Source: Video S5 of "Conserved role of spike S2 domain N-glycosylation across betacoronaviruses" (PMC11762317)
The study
The authors remove N-glycosylation sites in the S2 stem region of SARS-CoV-2 spike by Asn-to-Gln mutation, singly and in combination, and test what these glycans do in spike display, receptor binding, cell-cell fusion and viral entry.

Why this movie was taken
It belongs to a set of five cell-mixing movies, the others using parent spike or spike mutants; here the donor cells carry no spike. In the assay, human 293T donor cells are labelled with the green dye CMFDA (CellTracker Green) and added onto an unlabelled monolayer of 293T cells stably expressing the receptor ACE2. Green marks donor cells and their dye-labelled contents; it does not report spike. Grey is the transmitted-light image showing all cells. Single panel, Incucyte live-cell imaging begun immediately after mixing, one image every 2 h, printed clock from 0 to 24 h. Field 1.75 × 1.29 mm; scale bar 400 µm.

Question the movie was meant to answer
What happens to the donor cells and the ACE2 monolayer over 24 h when the donors lack spike, and do any multinucleated fused areas (syncytia) form?

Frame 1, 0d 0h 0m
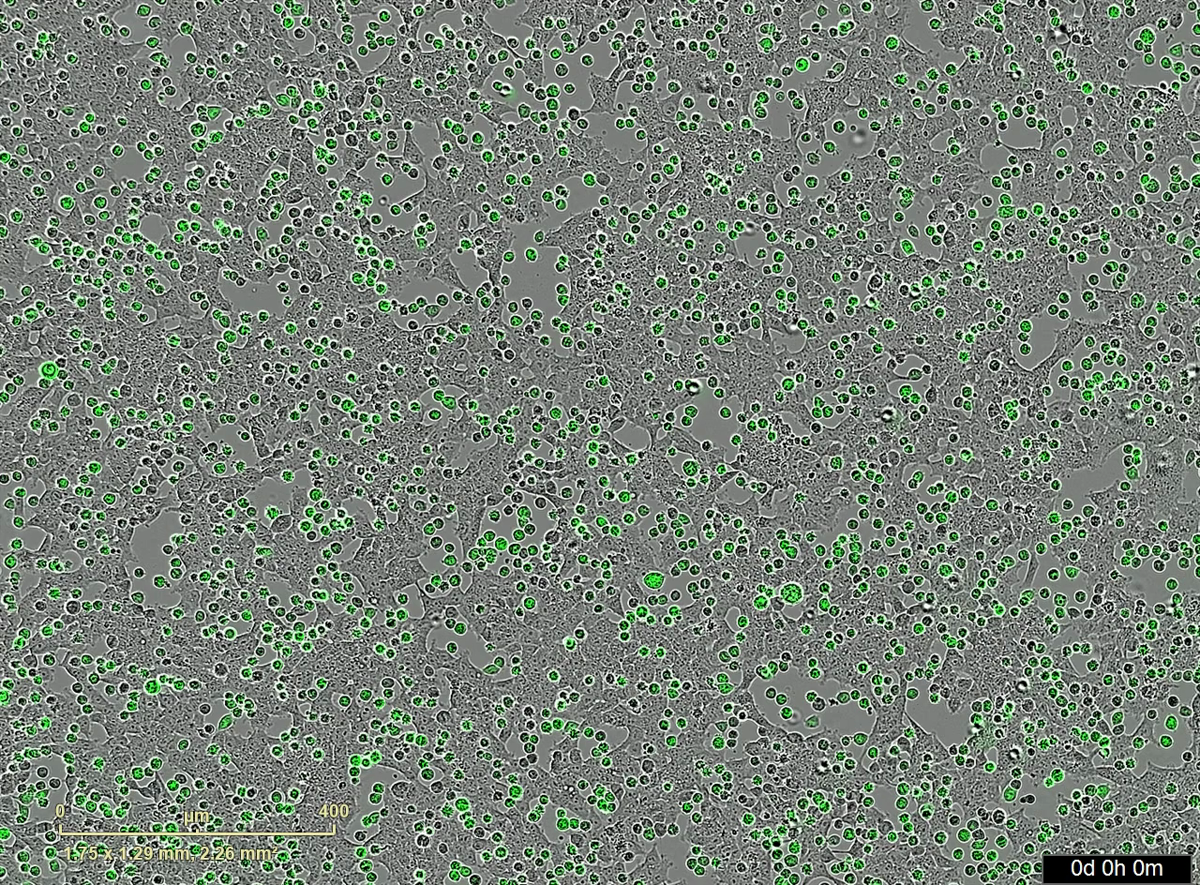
Two populations of human 293T cells have just been brought together: donors without spike, and a spread monolayer carrying ACE2. CMFDA enters the donors freely, is then cleaved and coupled to thiols such as glutathione, and stays trapped, so it marks where donor cytoplasm goes. In cells that do display spike, ACE2 binding and protease cleavage let the S2 subunit refold and pull the two plasma membranes together, opening a shared cytoplasm. Donors lacking spike have no such fusogen, so this mixture shows what adhesion, spreading, division and dye dilution look like on their own.

At time zero the donors are freshly settled suspension cells: they are round, about 15–20 µm across, mostly separate or in short chains and clusters, and sit both on the monolayer and in its bare gaps. Very few have an elongated outline, so attachment has barely begun. CMFDA varies between them, and some round cells look almost unlabelled; these could be poorly loaded donors or rounded monolayer cells. The ACE2 cells lie flat in a nearly continuous sheet that still leaves open substrate to grow into. A few labelled bodies are unusually large, but at this moment they probably came in with the donors as big cells or clumps. I see no labelled, spread-out multinucleated areas.

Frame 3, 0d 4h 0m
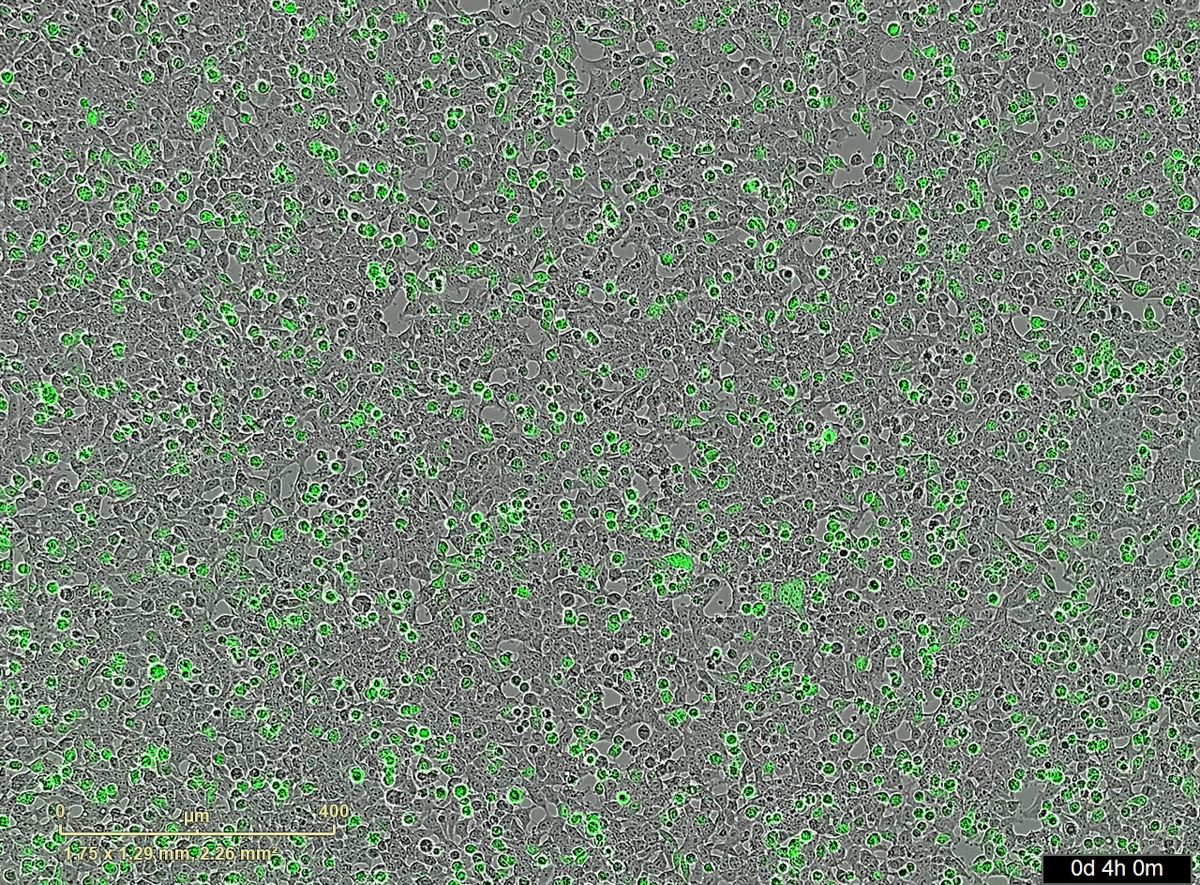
The donors are attaching and spreading into the ACE2 layer, and by 4 h roughly two-thirds of the sharply rounded, labelled cells have lost that shape. Many CMFDA-labelled spheres have become flat, angular or spindle-shaped cells, while others are still round. Integrins probably engage matrix on bare substrate, and cadherins may help grip neighbours, while actin-driven protrusion flattens the cell. Spike is not needed for any of this.

The large gaps shrink to small pockets, mostly within the first two hours, probably through both donor spreading and monolayer cells moving in. The labelled area grows by about half while the brightness of labelled cells hardly changes in this contrast-adjusted display. Larger donor footprints explain that growth, so a wider spread of label alone does not indicate transfer into ACE2 cells.

Two of the large labelled bodies present at mixing, then about 30 µm spheres, have flattened into broad patches roughly 40–50 µm across. Their early presence argues for big donors or clumps spreading rather than fusion with the monolayer. Dark dots scattered through one patch could be nucleoli of more than one nucleus, but nuclei cannot be counted here. Labelled areas otherwise remain cell-sized, with no expanding syncytia.

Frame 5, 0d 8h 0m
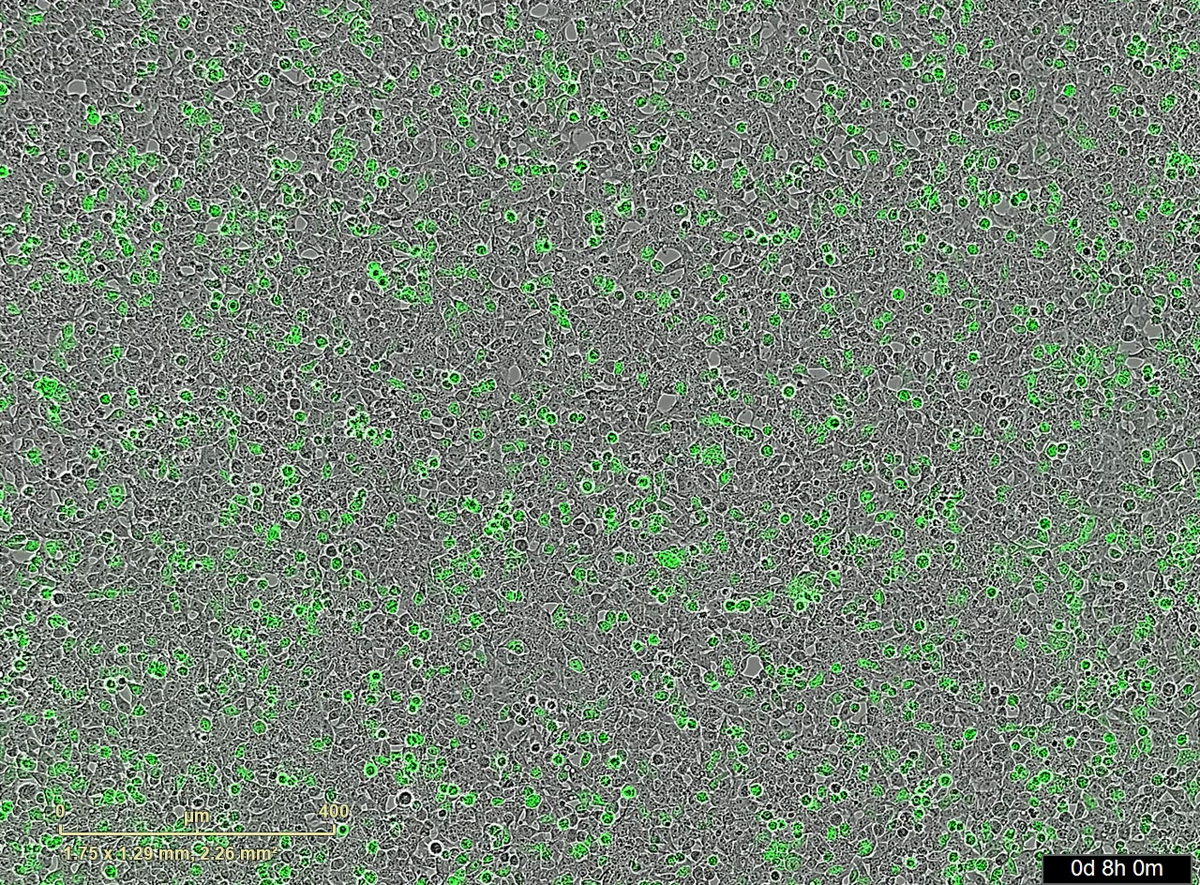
Spike-free donors are still attaching and becoming ordinary members of the layer. Between 4 and 8 h more round CMFDA-labelled cells flatten into angular outlines wedged between unlabelled neighbours, and the remaining gaps shrink to small, scattered pockets. Crowding now probably limits spreading, giving a tighter cobblestone sheet with cell borders still visible. Some round cells persist; they could be late attachers, dying cells or cells in mitosis, since 293T cells round up to divide.

The two broad labelled patches show no lasting expansion. At 6 h one of them abuts a flattened donor, so that together they look like one long labelled tract, but by 8 h a dark gap separates them again. Shared cytoplasm would not be expected to come apart so readily, so contact or overlap is the better reading. A rounded clump of several donors, about 40 µm across at 6 h, likewise loosens by 8 h into spread cells whose outlines can still be told apart: donors gather without merging visibly. One more patch has instead contracted into a bright, lobed cluster, perhaps dying or detaching. Label elsewhere stays in cell-sized units, with no convincing transfer to the ACE2 cells.

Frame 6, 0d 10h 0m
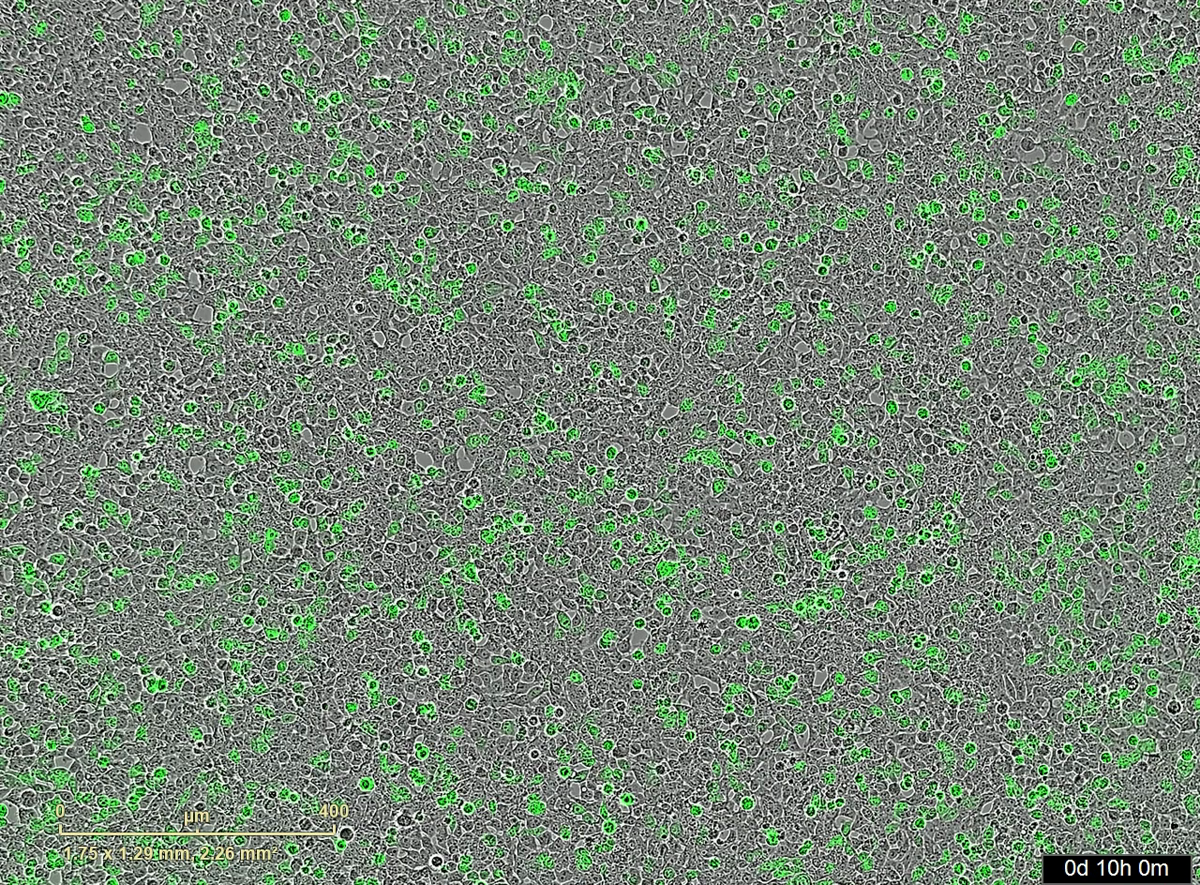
The co-culture is still taking in late donors while it rearranges its layer. Between 8 and 10 h more round donors flatten into angular, CMFDA-labelled cells among unlabelled neighbours, but some rounded cells remain, both labelled and unlabelled. Small pockets of bare substrate close in some places and appear in others, so the sheet is not simply sealing. Cell crawling and actomyosin contraction probably keep reshaping these pockets while division may add cells, though I cannot follow individual divisions at this interval.

The large labelled bodies still do not recruit ACE2 neighbours. The one near the left edge keeps about the same size. Of the two broad patches near the centre, one draws in from about 45 by 30 µm to 35 by 25 µm, which fits a large donor pulling back its edges. The other keeps about the same area while round labelled cells sit on or against it, so its outline looks more broken up. Progressive fusion would predict growth in both. Cell borders persist throughout the layer, and label remains in cell-sized units or clusters, consistent with donors that lack a fusogen.

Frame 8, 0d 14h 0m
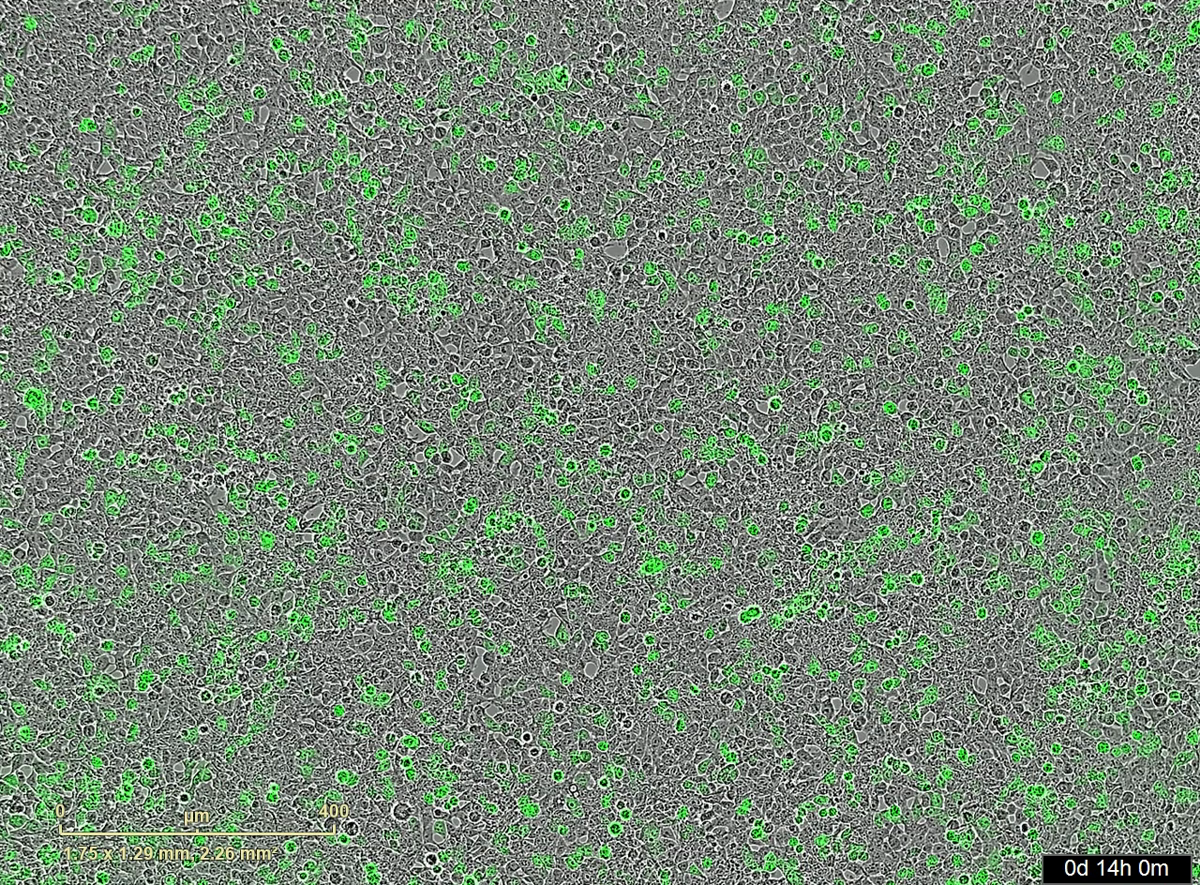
The spike-free co-culture is still packing and rearranging as one layer of separate cells. Between 10 and 14 h the last sharply rounded donors become scarcer, and more of the label lies in angular cells wedged among unlabelled neighbours. Late flattening probably accounts for much of this. Division should halve the trapped dye in each daughter, but labelled cells do not dim overall in this contrast-adjusted display, so the movie gives no sign of dilution, and I cannot trace sister cells at this interval. Bare pockets persist or appear in new places, as crawling and contraction keep shifting the sheet.

The large labelled body near the left edge draws in and becomes rounder, its compact part roughly 30–35 µm across, instead of recruiting neighbours. Contraction fits a large donor or clump losing its spread shape, perhaps before division or death. Near the centre, one of the broad patches from mixing stretches, with adjoining donors, into a narrow labelled tract about 80 µm long, but by 14 h covers about the same area as at 10 h. Elongation and contact between donors explain this at least as well as fusion, which should add area. Cell borders remain throughout the layer, with no convincing spread of label across neighbouring ACE2 cells.

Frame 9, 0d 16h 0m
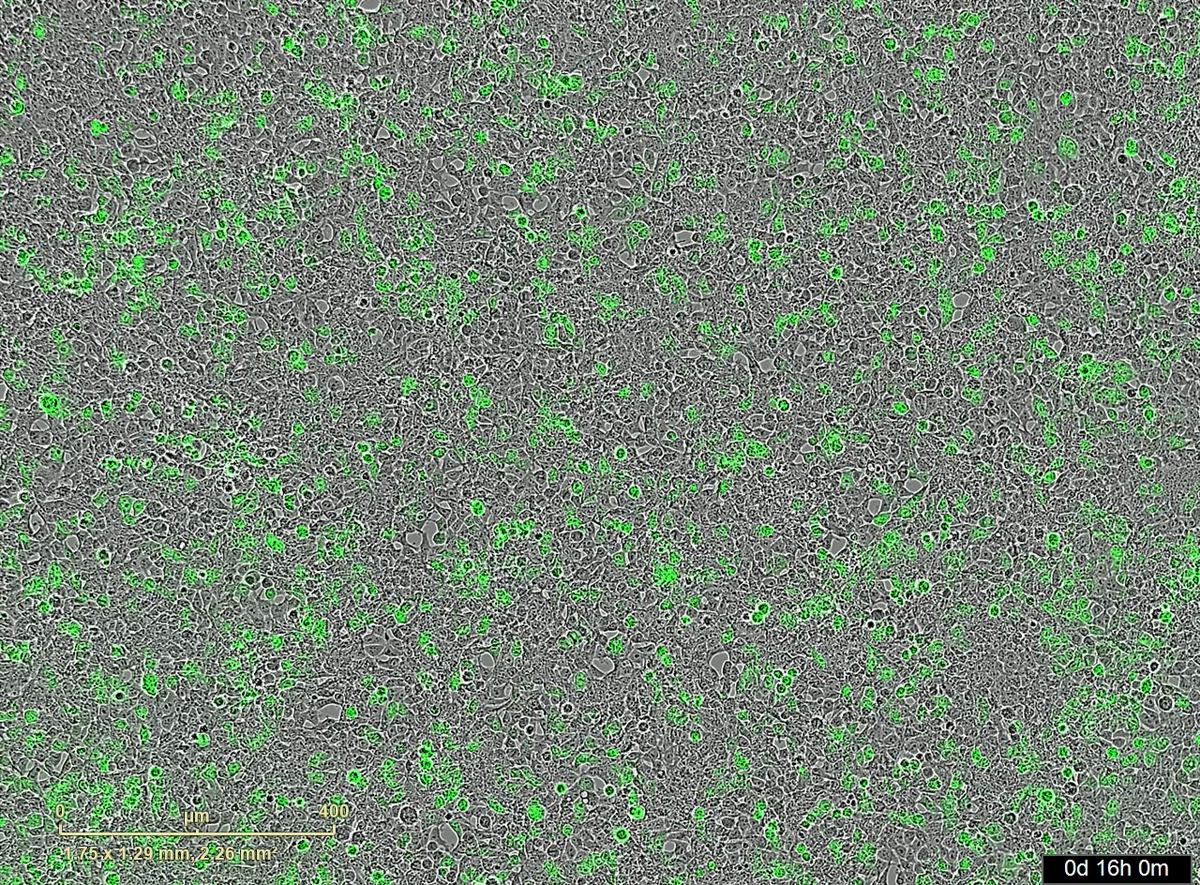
The layer keeps remodelling as separate cells, with no sign that donors and ACE2 cells share cytoplasm. One of the two large labelled bodies that had spread early near the centre, and had since drawn in to a compact oval, now flattens again into an irregular patch roughly 35–40 µm across, while a bright pair of donors below it stays round. Repeated rounding and spreading fits a large living donor, or a small clump, adjusting its adhesion; a growing syncytium would be expected to keep enlarging instead. Elsewhere the numbers of rounded and of strongly CMFDA-labelled cells hardly change, so most donors that will flatten have done so.

Bare pockets turn over within two hours. One in the lower right closes and another shrinks to a slit, while a new one opens beside an elongated, labelled cell whose outline hardly changes. Crawling and tension between neighbours probably pull such holes open and reseal them, so the layer is crowded but still mobile.

The body near the left edge stays rounded at about 30–35 µm and recruits no obvious neighbours. It shifts together with the whole field, so this is stage drift rather than migration.

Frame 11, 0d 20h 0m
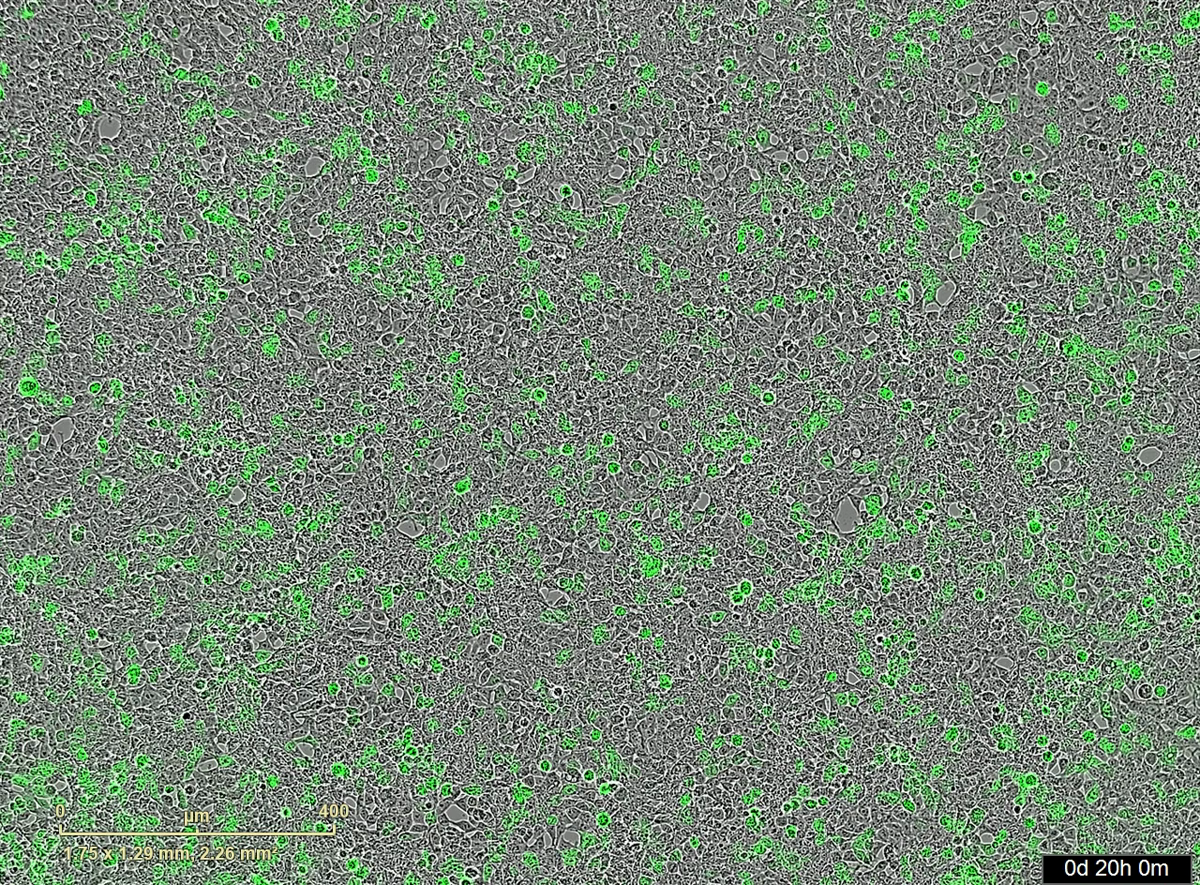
The spike-free mixture remains a crowded layer of separate cells, and most of the change over these four hours is mechanical. Right of centre, cells around a few small pockets of bare substrate pull apart so that a cluster of pockets opens by 18 h; by 20 h mostly one larger gap remains, about 35 by 50 µm. Neighbours probably contract and crawl against one another, resealing some openings while widening others. Another gap stays open throughout, beside the elongated labelled cell.

The large donor, or small clump, that flattened again near the centre stays about 35–40 µm across and scarcely dims, so it neither recruits neighbours nor visibly loses its CMFDA to them. The body near the left edge stays rounded at about 30 µm. Two labelled tracts need more caution. Above the centre, adjoining labelled cells form a tract about 90 µm long that does not lengthen after 16 h. Farther right, a tract looks more continuous by 20 h, but strongly and faintly labelled areas already adjoined there at 16 h. Neighbouring donors in contact or rearranging explain both at least as well as fusion, though borders inside them cannot be resolved. Borders persist between cells elsewhere.

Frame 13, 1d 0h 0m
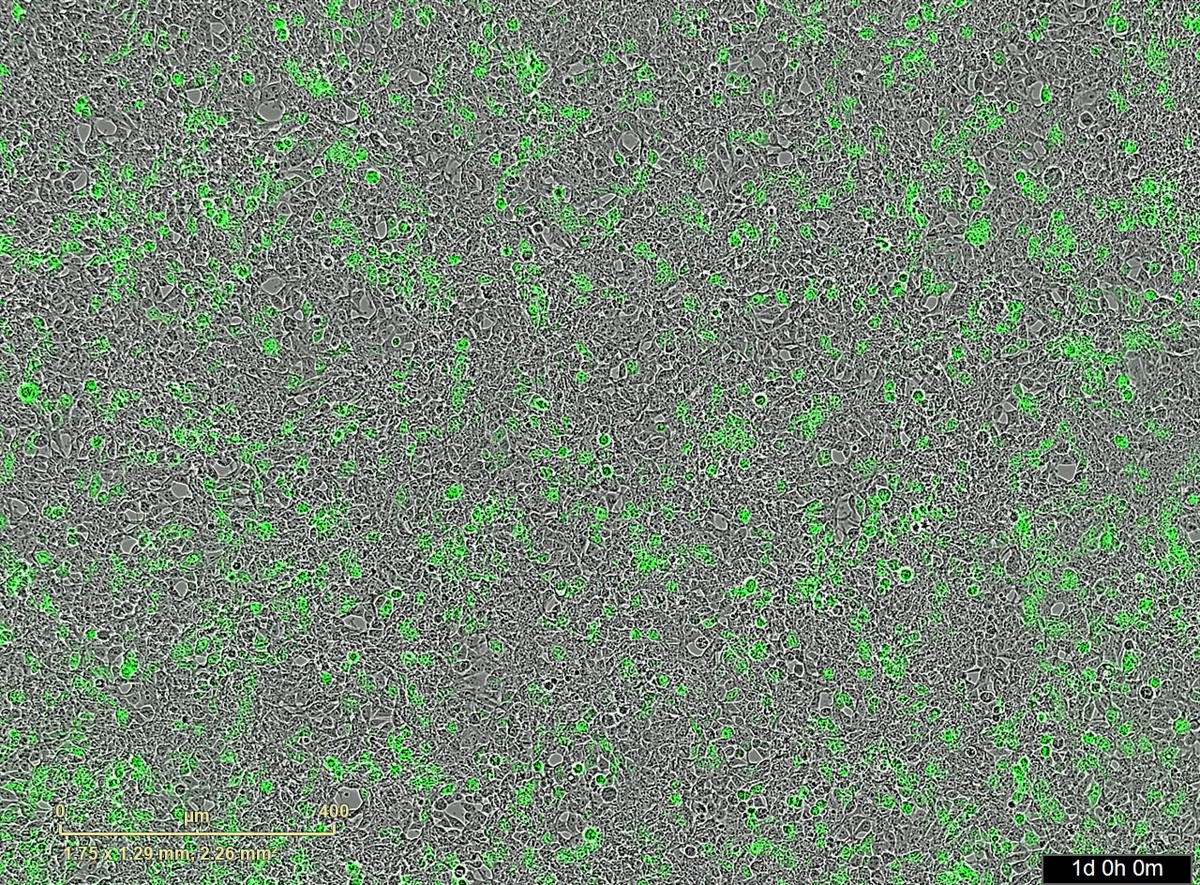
The spike-free mixture ends the day as a crowded, mobile layer of separate cells. The large gap right of centre widens slightly by 22 h, then by 24 h thin, flat cell margins occupy most of it, probably lamellipodia crawling from neighbours onto bare substrate. Other pockets shrink, while new ones open elsewhere, so the sheet never seals completely.

In the upper right, an elongated CMFDA-labelled cell or small clump draws into a compact, lobed body about 35–40 µm across by 22 h and stays that size, which fits contraction rather than recruitment. The body near the left edge also remains about 30 µm, and the labelled tract farther right does not advance into the ACE2 layer. The 90 µm tract above the centre draws together into a patch about 60 by 50 µm. Its labelled area is about a quarter larger than at 20 h, so clumping donors are likely but a small fusion among them is possible.

Over 24 h, donors attach, spread and intermingle without visible expanding syncytia. The layer shows none of the smooth, borderless areas that spread through the matched movie with parent spike. This fits the absence of a fusogen: adhesion and contact with ACE2 cells are not enough. Without a nuclear marker, isolated small fusions cannot be excluded.

